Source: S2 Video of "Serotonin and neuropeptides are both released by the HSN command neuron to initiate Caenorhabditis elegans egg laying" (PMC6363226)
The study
The authors use mutants, optogenetics and calcium imaging in intact adult C. elegans hermaphrodites to test which signals the HSN motor neurons use to control egg laying.

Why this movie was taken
It illustrates the recording method. The worm moves freely between a coverslip and an agar chunk while the stage is moved by hand to keep the egg-laying system in view. The vm1 and vm2 vulval muscles express mCherry (calcium-insensitive) and GCaMP5 (brighter when calcium rises). After a title card: left, mCherry (red); right, GCaMP5 (green); centre, false-coloured GCaMP5/mCherry ratio (towards red = higher calcium) over bright-field, in which egg release can be watched for. The graph below plots mean GCaMP5 intensity in the automatically detected muscle region against time. Medial focus makes vm1 and vm2 hard to tell apart. Short clip from a one-hour recording at 20 frames per second, 20X objective; no clock or scale bar in the frames shown. The genotype of this animal is not stated.

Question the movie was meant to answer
How does calcium in the vulval muscles change over time in a behaving worm, and how do any changes relate to egg release?

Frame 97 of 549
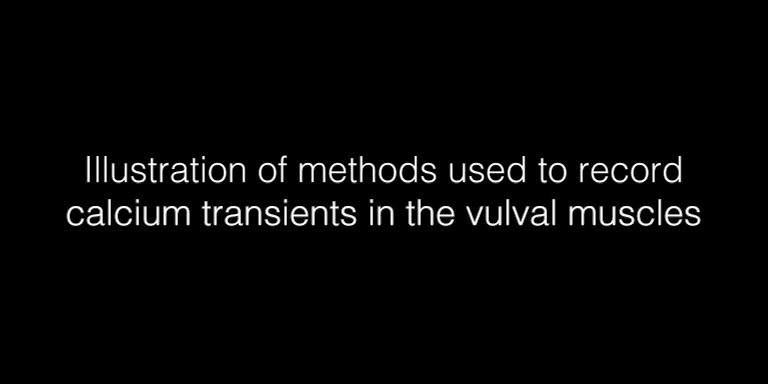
The egg-laying system of an adult C. elegans hermaphrodite is a small neuromuscular circuit that opens the vulva and expels eggs held in the uterus. From other work, the paired HSN motor neurons release serotonin and neuropeptides that make the vm1 and vm2 vulval muscles more excitable. The cholinergic VC neurons also synapse on vm2, and the vulva-associated uv1 cells feed back inhibition. Activity typically alternates between long quiet periods and active bouts lasting a few minutes, in which rhythmic input linked to locomotion can trigger muscle calcium transients. Weak or local transients produce twitches, whereas strong, coordinated contraction of the muscles around the vulva can release an egg.

Here the vulval muscles themselves will report: GCaMP5 brightens as calcium rises in their cytoplasm, while mCherry shows where the muscles are and helps correct for movement and focus. The test is how large and frequent the transients are, and which ones coincide with an egg leaving.

The muscles' present state cannot be judged, because this frame is still the title card, announcing calcium transients but showing no worm. Whether the animal is quiet or in an egg-laying bout, and how many eggs it holds, remains open.

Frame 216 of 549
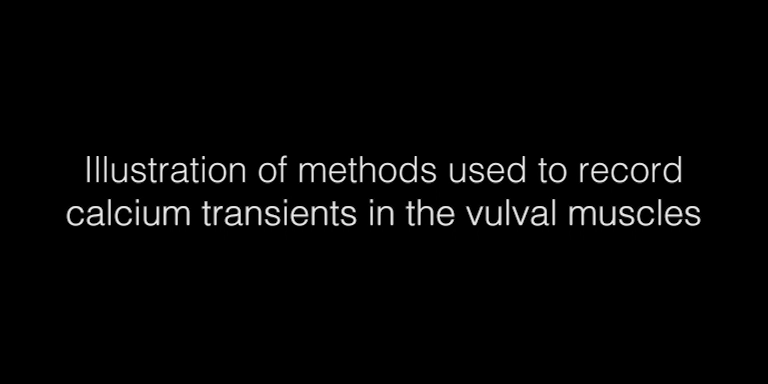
The vulval muscles have still not come into view, so this interval says nothing about their calcium, their contraction or any egg release. The title card is still up and only starting to fade, and its duration should not be read as a quiet period of the circuit.

When the worm appears, the first thing to establish is the muscles' resting state. In other recordings, muscles in the inactive state show low GCaMP5 with sparse, small transients, whereas an active bout brings frequent ones, some of them strong enough to open the vulva. A true calcium rise should lift GCaMP5 relative to mCherry in the same muscle cells. If both signals rise together, the muscles have more likely moved into focus or bunched up as they shorten. Which state this animal is in remains open.

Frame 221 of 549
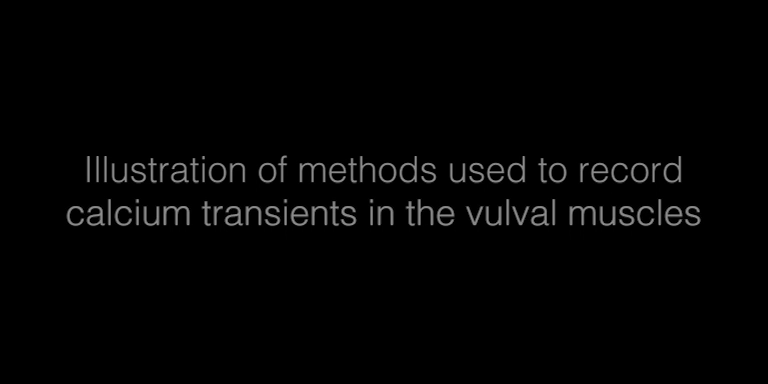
The vulval muscles are still out of view, so nothing about their calcium, contraction or egg release can be read from this interval. Only the title card changed, fading steadily, and that dimming has no physiological meaning.

Because the clip is cut from an hour-long recording, the muscles will probably appear partway through whatever state the circuit is already in. The first GCaMP5 level seen should therefore not be taken as rest. A baseline is better taken from the low points between transients, once several have passed. The graph follows GCaMP5 intensity alone, so any rise on it needs checking against the ratio image before it is credited to calcium entering the muscle cytoplasm. The animal's activity state and egg load remain unknown.

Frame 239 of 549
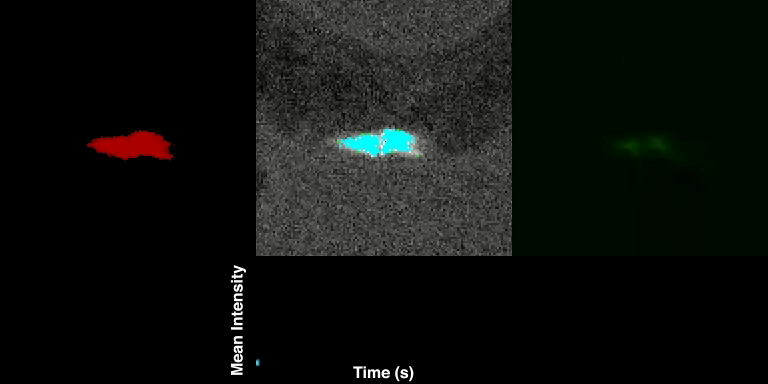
The vulval muscles come into view with little calcium in their cytoplasm, so they are probably relaxed or between transients. The GCaMP5/mCherry ratio sits toward the low end of its scale across nearly the whole muscle region, and the first graph point is near the bottom. GCaMP5 is faint while mCherry marks the muscles clearly, so the weak calcium signal is not simply muscle lost from view.

The muscles form two groups meeting at a narrow gap, most likely the anterior and posterior sets on either side of the closed vulval slit. GCaMP5 is slightly brighter in two small patches flanking that gap, and both sides have similarly low ratios, so neither set is clearly activated ahead of the other. vm1 and vm2 cannot be separated here.

No egg is visible outside the vulva, though the bright-field is too grainy to show what the uterus holds. One time point cannot distinguish an inactive phase from a pause within an active bout.

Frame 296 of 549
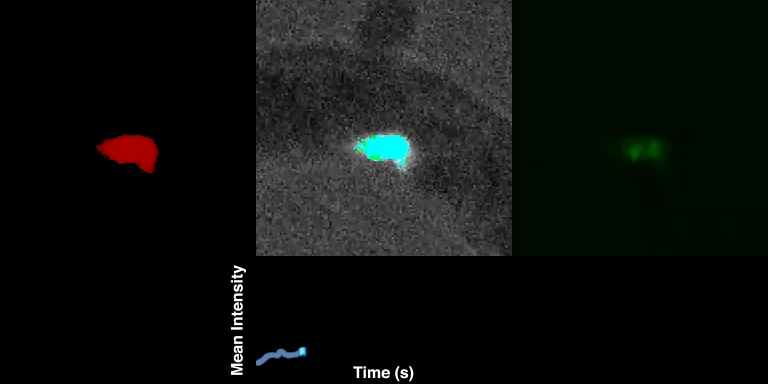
The vulval muscles shorten along the body while their calcium stays mostly low, so this probably reflects the worm's posture more than a strong contraction of their own. As the animal crawls, its body changes from bowed outward at the vulva to bent toward the ventral side. The mCherry-marked region loses nearly a third of its length, and the gap between the two muscle groups closes. GCaMP5 dips during much of that shortening, so the ventral bend, not calcium-driven contraction, is probably what squeezes the muscles together.

Twice, the ratio and GCaMP5 rise briefly in one muscle group while the other stays low, and each time they fall back. The second rise comes when muscle length is barely changing, so packing cannot explain it. These are probably weak local twitches, although a focus change could contribute.

No egg is seen leaving the vulva. Early on, however, an egg-sized dark oval lies outside the body on the ventral side, clear of the vulva, so it was probably laid before the clip began. In other recordings, muscle transients are timed to body bends; here a bend passes without a strong one.

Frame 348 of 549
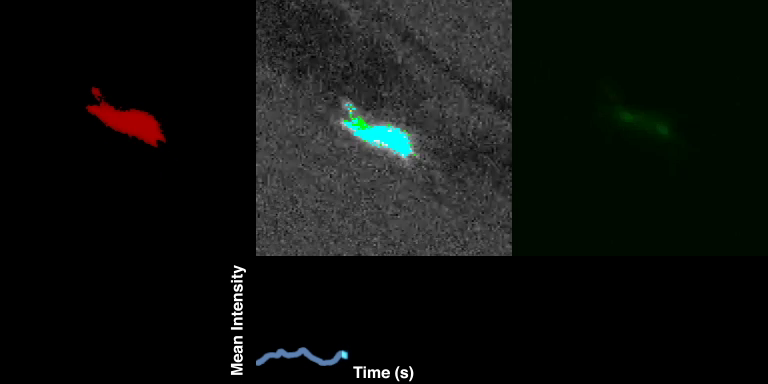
The vulval muscles re-extend as the ventral bend passes, while their calcium stays near its low level. The mCherry-marked region unfolds from a compact arch into a long strip, and mean GCaMP5 falls back close to its starting value. Lengthening in step with the bend supports posture as the main cause of the earlier shortening.

GCaMP5 then climbs briefly and slightly while the muscles are still stretched, so packing alone does not explain it. The ratio rises modestly at one end only, in the same group that showed the earlier weak rises, and traces of this last to the end of the interval. It may be another weak local twitch, though thin muscle or misaligned channels at that edge could also produce it.

Midway, two dark ovals, probably eggs, lie outside the body beside the vulva. They come into view ahead of the vulva, on the side the worm is crawling toward, and the vulva then passes over them. They were therefore already on the substrate, not released now. If they are this worm's eggs, it may be in or just past an active bout.

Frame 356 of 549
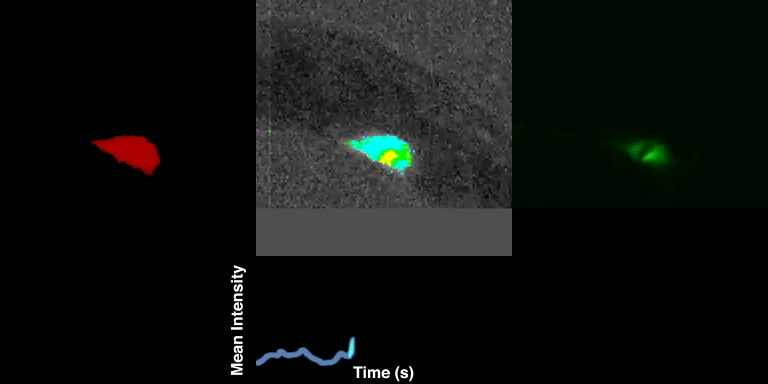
The vulval muscles now fire their first clear calcium transient of the clip, as the worm begins to bend ventrally again. Mean GCaMP5 shoots to its highest value so far within a few frames, and the GCaMP5/mCherry ratio rises too, so packing of the muscle alone does not explain it. Calcium probably enters through voltage-gated channels after synaptic excitation. In other recordings such twitches are strongest at the ventral tips of vm1, which motor neurons VA7 and VB6 innervate [PMC5142809]; this patch fits that, but vm1 is not resolved here and no neuron is visible.

The ratio first rises across much of the ventral edge, then concentrates in a patch beside the vulval slit, in the group on the trailing side. It falls back toward the far tip of the other group, while much of the dorsal side stays low. GCaMP5 brightens in both groups flanking the slit, more strongly and for longer in the trailing one. The mCherry-marked region becomes shorter and deeper, consistent with contraction plus bending.

No egg emerges, so this resembles a local twitch so far, but it may still be building. The small earlier rise at one end never clearly cleared before this response joined it, so it could have been an early sign of it as easily as an edge effect.

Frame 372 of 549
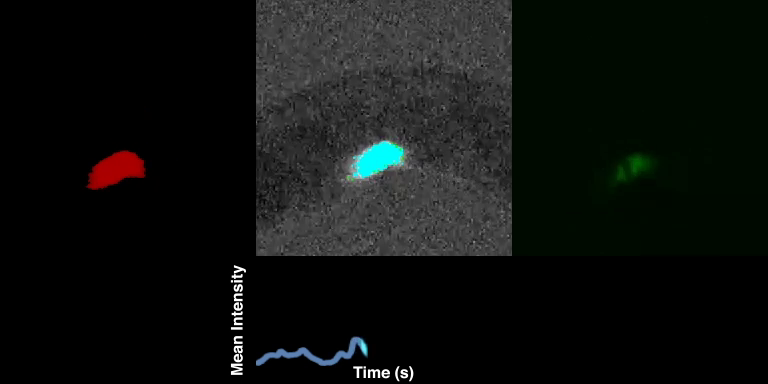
The vulval muscles end their calcium transient without releasing an egg, which fits a twitch rather than a full egg-laying contraction. Mean GCaMP5 holds near its peak briefly, then falls through roughly half its rise. The high-ratio patch beside the slit shrinks in place and disappears instead of spreading through the rest of the muscle, so the response stayed local. GCaMP5 remains faintly visible on both sides of the slit, but the ratio is low again almost everywhere.

The mCherry-marked region stays compact on the inner side of the ventral bend while the ratio drops. Calcium therefore falls without the muscles re-extending, which strengthens the case that the rise was real and not just packing. The persistent shortening is probably held by posture.

Excitation has probably ceased, with pumps returning calcium to the sarcoplasmic reticulum or out of the cell; GCaMP5's slow release of calcium may prolong the visible decay. One twitch cannot settle whether the animal is in an active bout.

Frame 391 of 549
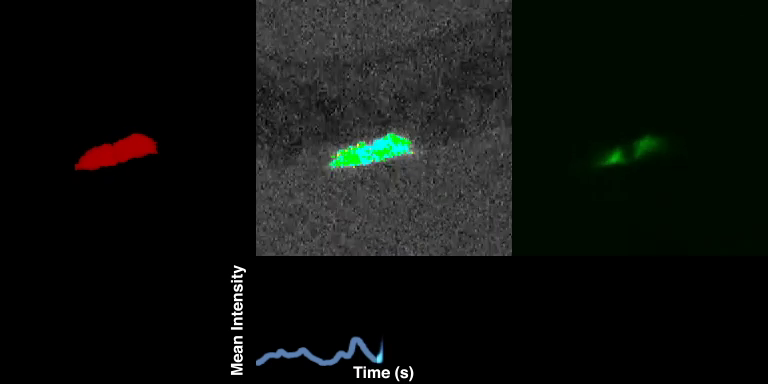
The vulval muscles finish recovering from the twitch, then abruptly begin a second, more widespread calcium transient. For most of the interval mean GCaMP5 sinks back almost to its starting level and the ratio stays low. Meanwhile the worm unbends and the mCherry-marked muscles lengthen, supporting the idea that posture was holding them short.

Within the last three or so frames, the ratio jumps in both muscle groups flanking the slit, GCaMP5 brightens on both sides, and the graph turns sharply upward. The muscles are still extended, so packing cannot explain this rise. Unlike the earlier local patch, this response engages both sides almost together, probably through shared synaptic input or electrical coupling by gap junctions, which the movie cannot separate.

It also starts as the ventral bend straightens, so a simple link between ventral bending and excitation looks weaker. No contraction or egg release is visible yet. Two transients close together make an active bout somewhat more likely.

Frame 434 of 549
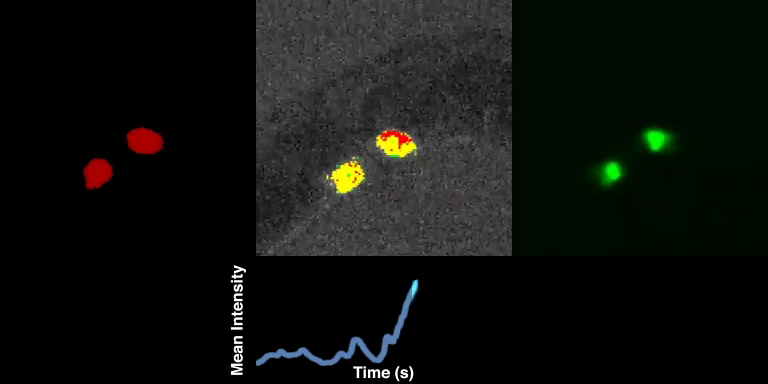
The vulval muscles now contract strongly and together, probably pulling the vulva open, but only after a first, weaker attempt subsides. The response that has just begun becomes strongest in the trailing group, then fades in both groups without an egg; this makes the brief shoulder on the graph. Within about half a second the other group, on the side the worm is crawling toward, takes over. Its ratio becomes high, spreads along the ventral edge across the slit, and then both groups are high. Mean GCaMP5 climbs to nearly four times the earlier twitch's rise, close to the roughly fourfold difference reported between egg-laying and twitch transients [PMC5142809].

As calcium rises, each mCherry-marked group shortens into a rounded mass and the two draw apart across the slit. The worm is bending ventrally again, but earlier such bending pressed the groups together. Their separation therefore points to active contraction, although automatic detection may exaggerate the gap. The main rise also restores the link with ventral bending that I had downplayed.

Strong excitation probably drives calcium entry in both groups, perhaps with coupling helping it spread; the neurons responsible are not visible. In other work, release needs muscles on both sides of the vulva to contract, and HSN helps coordinate them [PMC5142809]. The response now looks like an egg-laying contraction, but no egg is seen emerging yet.

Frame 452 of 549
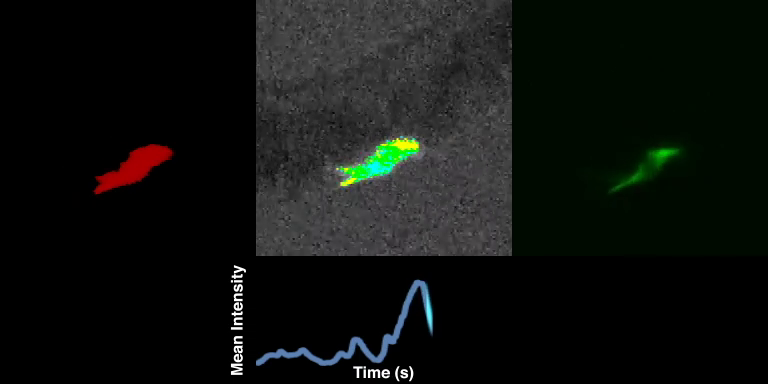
The vulval muscles open the vulva far enough to release an egg, then relax quickly. Just as mean GCaMP5 peaks, a dark oval appears outside the body against the slit, where none was visible a few frames earlier, and then it is left behind as the worm moves on. Its abrupt appearance at the vulva, with both muscle groups highly active, makes a fresh release much more likely than an old egg drifting past.

The two groups rejoin as the egg appears, so the earlier gap was probably a real opening held by contraction. They then lengthen while the ratio falls, first around the slit and in one group, later in the other, with the outer tips staying highest. Mean GCaMP5 loses more than half its rise, faster than it built up. Excitation has probably stopped and calcium is being pumped away; lengthening also dilutes the mean signal, but the falling ratio shows calcium is truly dropping. Compared with the earlier twitch, release here accompanied a much larger transient shared by both groups.

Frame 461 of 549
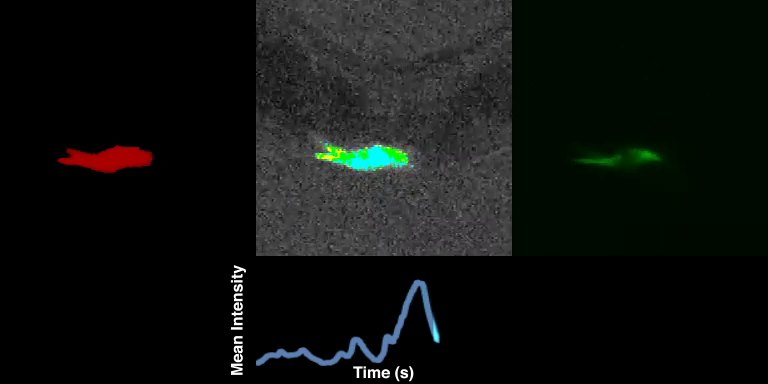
The vulval muscles continue to recover after releasing the egg, but the fall in calcium is slowing. Mean GCaMP5 drops only a little further and is now near the peak of the earlier twitch, still above its starting level. Calcium clearance usually slows as cytoplasmic levels approach rest, and GCaMP5's own slow release of calcium may add to this tail.

The low-ratio zone around the slit widens through the thicker muscle group, whose tip loses its high ratio. The slender outer end of the other group keeps an intermediate-to-high ratio, either a real lag in clearance or unreliable ratios in thin muscle. Recovery therefore remains uneven.

The mCherry-marked muscles stay joined and lengthen slightly as the body swings toward a shape bowed outward at the vulva, so the dorsal bend probably helps stretch them. No second egg appears. The vulva has probably closed, but whether another transient follows remains open.

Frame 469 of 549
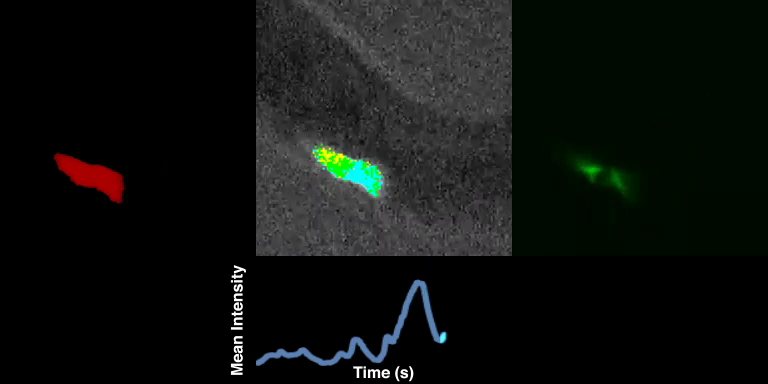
The vulval muscles stop recovering evenly: calcium rises again in one group while it keeps falling in the other. Mean GCaMP5 levels off and turns up very slightly, still above its starting level, because the two groups change in opposite directions. In the group that had the slender tip, GCaMP5 brightens and the ratio rises through much of the outer half, then partly subsides. The rise begins while the muscles are still fully extended, so neither slow clearance nor packing explains it; a weak new local input is more likely. This group's sudden broadening partway through is probably a focus change, which may exaggerate the later brightness but comes after the rise has started. Across the slit, the ratio drops to low in nearly all of the other group, so this is not a second coordinated transient.

The mCherry-marked muscles then shorten somewhat as the outward bow moves along the body and the vulval region straightens. The groups stay joined and no further egg appears.

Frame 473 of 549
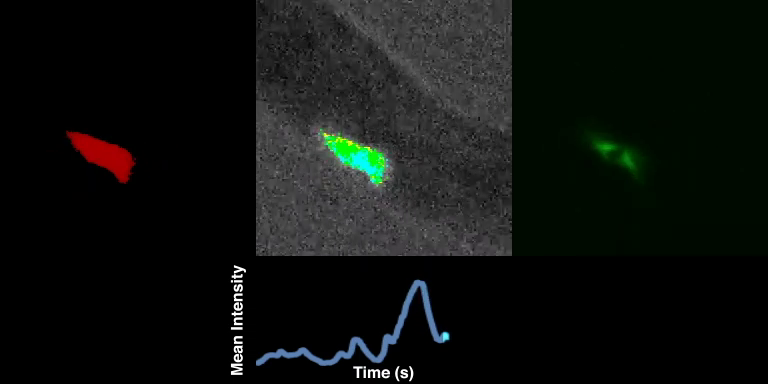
The vulval muscles hover at a partly recovered calcium level, with the imbalance between the two groups easing. Mean GCaMP5 stays almost flat, about as high as the first twitch's peak. In the group that had just risen again, the ratio falls to intermediate through most of its body, as expected if a weak local input had ended. A thin high rim remains along its dorsal edge, where slight channel misalignment in a moving worm could produce it.

Across the slit, the other group's ratio rises from low to intermediate along its dorsal and outer margins, while its ventral part and the slit region stay low. This could be weak renewed excitation, but it is too small and edge-bound to call a transient.

The body straightens further as the outward bow passes, yet the mCherry-marked muscles barely change length, so there is no sign of a fresh contraction. No second egg appears.

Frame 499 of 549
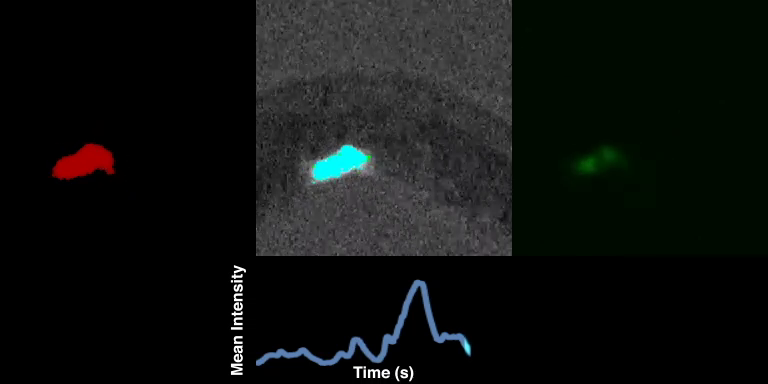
The vulval muscles finish clearing calcium from the egg-laying contraction, even as the worm bends ventrally again. Mean GCaMP5 holds its plateau for about half the interval, then drops to slightly above its starting level. The group across the slit reaches a low ratio first. In the fork-tipped group, the ratio and GCaMP5 rise again through the outer half before falling to low everywhere. This is the second one-sided rise since the egg, and muscle length hardly changes during it, so repeated weak local input probably prolongs the plateau, though a focus shift could also contribute.

The mCherry-marked muscles shorten and arch on the inner side of the bend. Packing should raise mean GCaMP5, so its fall together with the ratio indicates a real loss of calcium. The shortening is therefore probably postural.

Ventral bending thus permits strong transients but does not guarantee them. Excitatory drive may be weaker now, or feedback inhibition such as that from uv1 may be acting; neither is visible. No second egg appears.

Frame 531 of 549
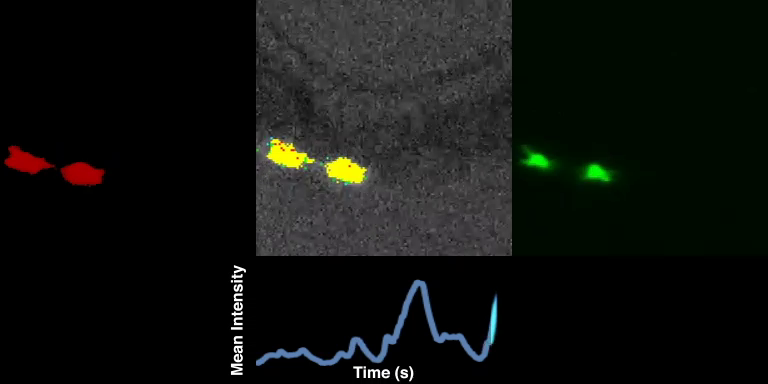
The vulval muscles fire a second strong calcium transient that spreads to both groups and probably begins to open the vulva again. Mean GCaMP5 first sinks close to its starting level with the ratio low everywhere, so this is new excitation rather than residue from the last contraction. The ratio then rises in the outer half of the fork-tipped group while the other stays low, and within a few more frames both are high. One-sided onset followed by rapid sharing fits local synaptic input spreading by electrical coupling, or slightly staggered input to each side.

The mCherry-marked groups then round up and draw apart, as before the earlier egg, while mean GCaMP5 climbs more steeply than last time and nears that peak.

The rise starts as the ventral bend straightens and continues as the body bows outward at the vulva, so strong transients are not confined to ventral bending as I had implied; the bow may also widen the gap. Any inhibition after the first egg was brief. Recurrence favours an active bout, but no second egg is visible yet.

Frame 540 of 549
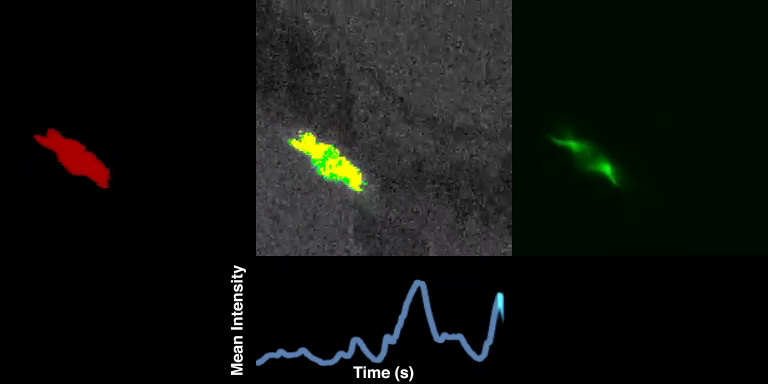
The vulval muscles open the vulva and release a second egg, then begin to relax. Within about two frames a dark oval appears outside the body against the slit, where none was visible before, and is left behind as the worm moves on; this makes a fresh release far more likely than an older egg drifting past.

The two mCherry-marked groups rejoin as the egg appears, then merge into one strip. Body shape barely changes during that quick closure, so contraction probably held the gap open more than the outward bow I suggested last time.

Mean GCaMP5 tops out slightly below the first egg's peak and starts falling. The ratio again drops first around the slit while the outer ends stay high, so calcium clearance or loss of excitation probably starts centrally. Both eggs seen leaving accompany large transients shared by both groups, whereas the small local twitch released none. Two releases in quick succession strongly favour an active bout.

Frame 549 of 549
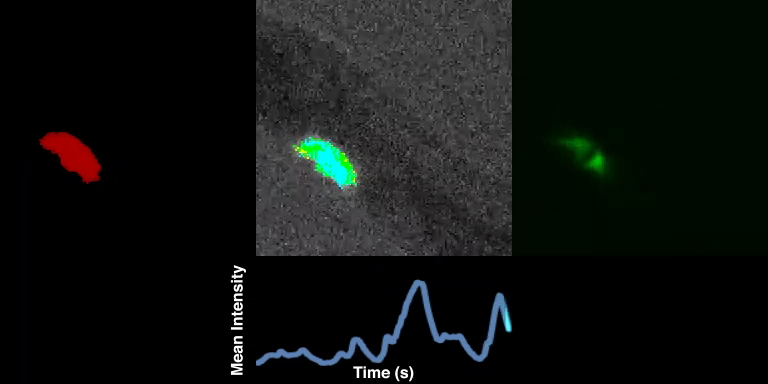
The vulval muscles clear calcium after the second egg, as they did after the first. Mean GCaMP5 loses about half its rise, yet the clip ends with it still above the earlier twitch's peak, so recovery is incomplete. The ratio falls first around the slit, then outward through both groups; the outer end of the fork-tipped group is last to drop. Seeing this order twice suggests a real regional difference in clearance or in when excitation stops, though thin muscle at the tip may exaggerate the lag.

The mCherry-marked muscles shorten and arch as the body seems to start another ventral bend. Packing should raise mean GCaMP5, so its fall reflects real calcium loss and the shortening is probably postural. No third egg appears.

Overall, calcium rises as discrete transients. Local twitches released nothing, and neither did a weaker rise that engaged both groups just before the first large one; each of the two large transients that filled both groups released one egg. Sharing across the slit therefore seems insufficient unless the response is also strong. Such a short clip cannot show which neurons drove them, or how long the probable active bout lasted.

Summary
The vulval muscles open the vulva when synaptic excitation raises calcium in their cytoplasm. From other work, HSN makes them more excitable, and cholinergic input linked to locomotion helps trigger individual contractions. The worm appears by frame 239, with muscle calcium low; eggs already lie on the substrate early in the clip (about 242–262 and 321–337). Through frame 348, shape changes mostly follow body bending, with only weak, brief rises in one muscle group. At about 350–363, calcium rises locally beside the slit, then falls by 372 without an egg: a twitch. A weaker response in both groups starts at 391 and is fading by about 400. From 402 a large one builds in the leading group and then fills both; by 434 they have rounded up and drawn apart. An egg appears outside at 435 as calcium peaks. Calcium lingers at a plateau, with two one-sided rises (about 464 and 483), then nears baseline. Another large, shared transient starts at 515, with a second egg at 533. Calcium is still falling at 549. Every sixth frame is a repeat, so at 20 recorded frames per second the two releases are about four seconds apart, which suggests an active bout.

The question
Vulval muscle calcium changes as discrete transients of different size and extent. The local twitch and the weaker two-sided rise (391–400) released no egg. Each large transient shared by both groups accompanied one egg, at its peak (435 and 533). The first rose nearly four times as much as the twitch, matching the roughly fourfold difference reported elsewhere [PMC5142809]. The GCaMP5/mCherry ratio rose with mean GCaMP5, so movement or packing alone cannot explain these rises. The plotted curve runs slightly behind the images, by up to about eight frames late in the clip, so release is best timed against the muscles themselves. The movie answers the question partly: the sequence is clear for this animal, but it includes only two releases, inferred from eggs appearing within one recorded frame beside the slit in grainy bright-field. It cannot show how often large transients fail, how quiet periods look, or which neurons drive activity. With genotype unstated, it says nothing about HSN signals.

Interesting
1. Both large transients strengthened first in the fork-tipped group on the leading side (probably anterior, if the worm is crawling forward) and then filled both. Other one-sided rises in that group did not spread, and the twitch was strongest in the other group. In other work, release needs both anterior and posterior muscles, and HSN helps coordinate them [PMC5142809]. What decides whether a one-sided start spreads, gap junctions or staggered input, is open. Confidence is moderate for the order, low for the cause. Faster, sharper imaging with muscle-specific gap-junction loss could test this.

2. Muscle groups rejoined as each egg appeared, and calcium then fell, first around the slit. Relaxation right after release is also reported elsewhere. Egg passage does activate uv1, but its calcium peaks about two seconds after release [PMC5142809], probably too late to cause this immediate fall. Unloading of the muscles, or excitation simply ending, is more likely. Confidence is low for the cause, moderate for the order of decline. Imaging worms without eggs, or with uv1 silenced, would help.

3. The first large transient built mainly during ventral bending, the second from straightening into an outward bow, and one ventral bend (around 499) brought none. In other recordings, egg-laying transients come earlier in the bend than twitches, as the vulval region moves from relaxed toward ventral contraction [PMC5142809]. Body bends may bias excitation rather than dictate it. Confidence is low to moderate. Body curvature could be correlated with calcium across the full hour and many worms.

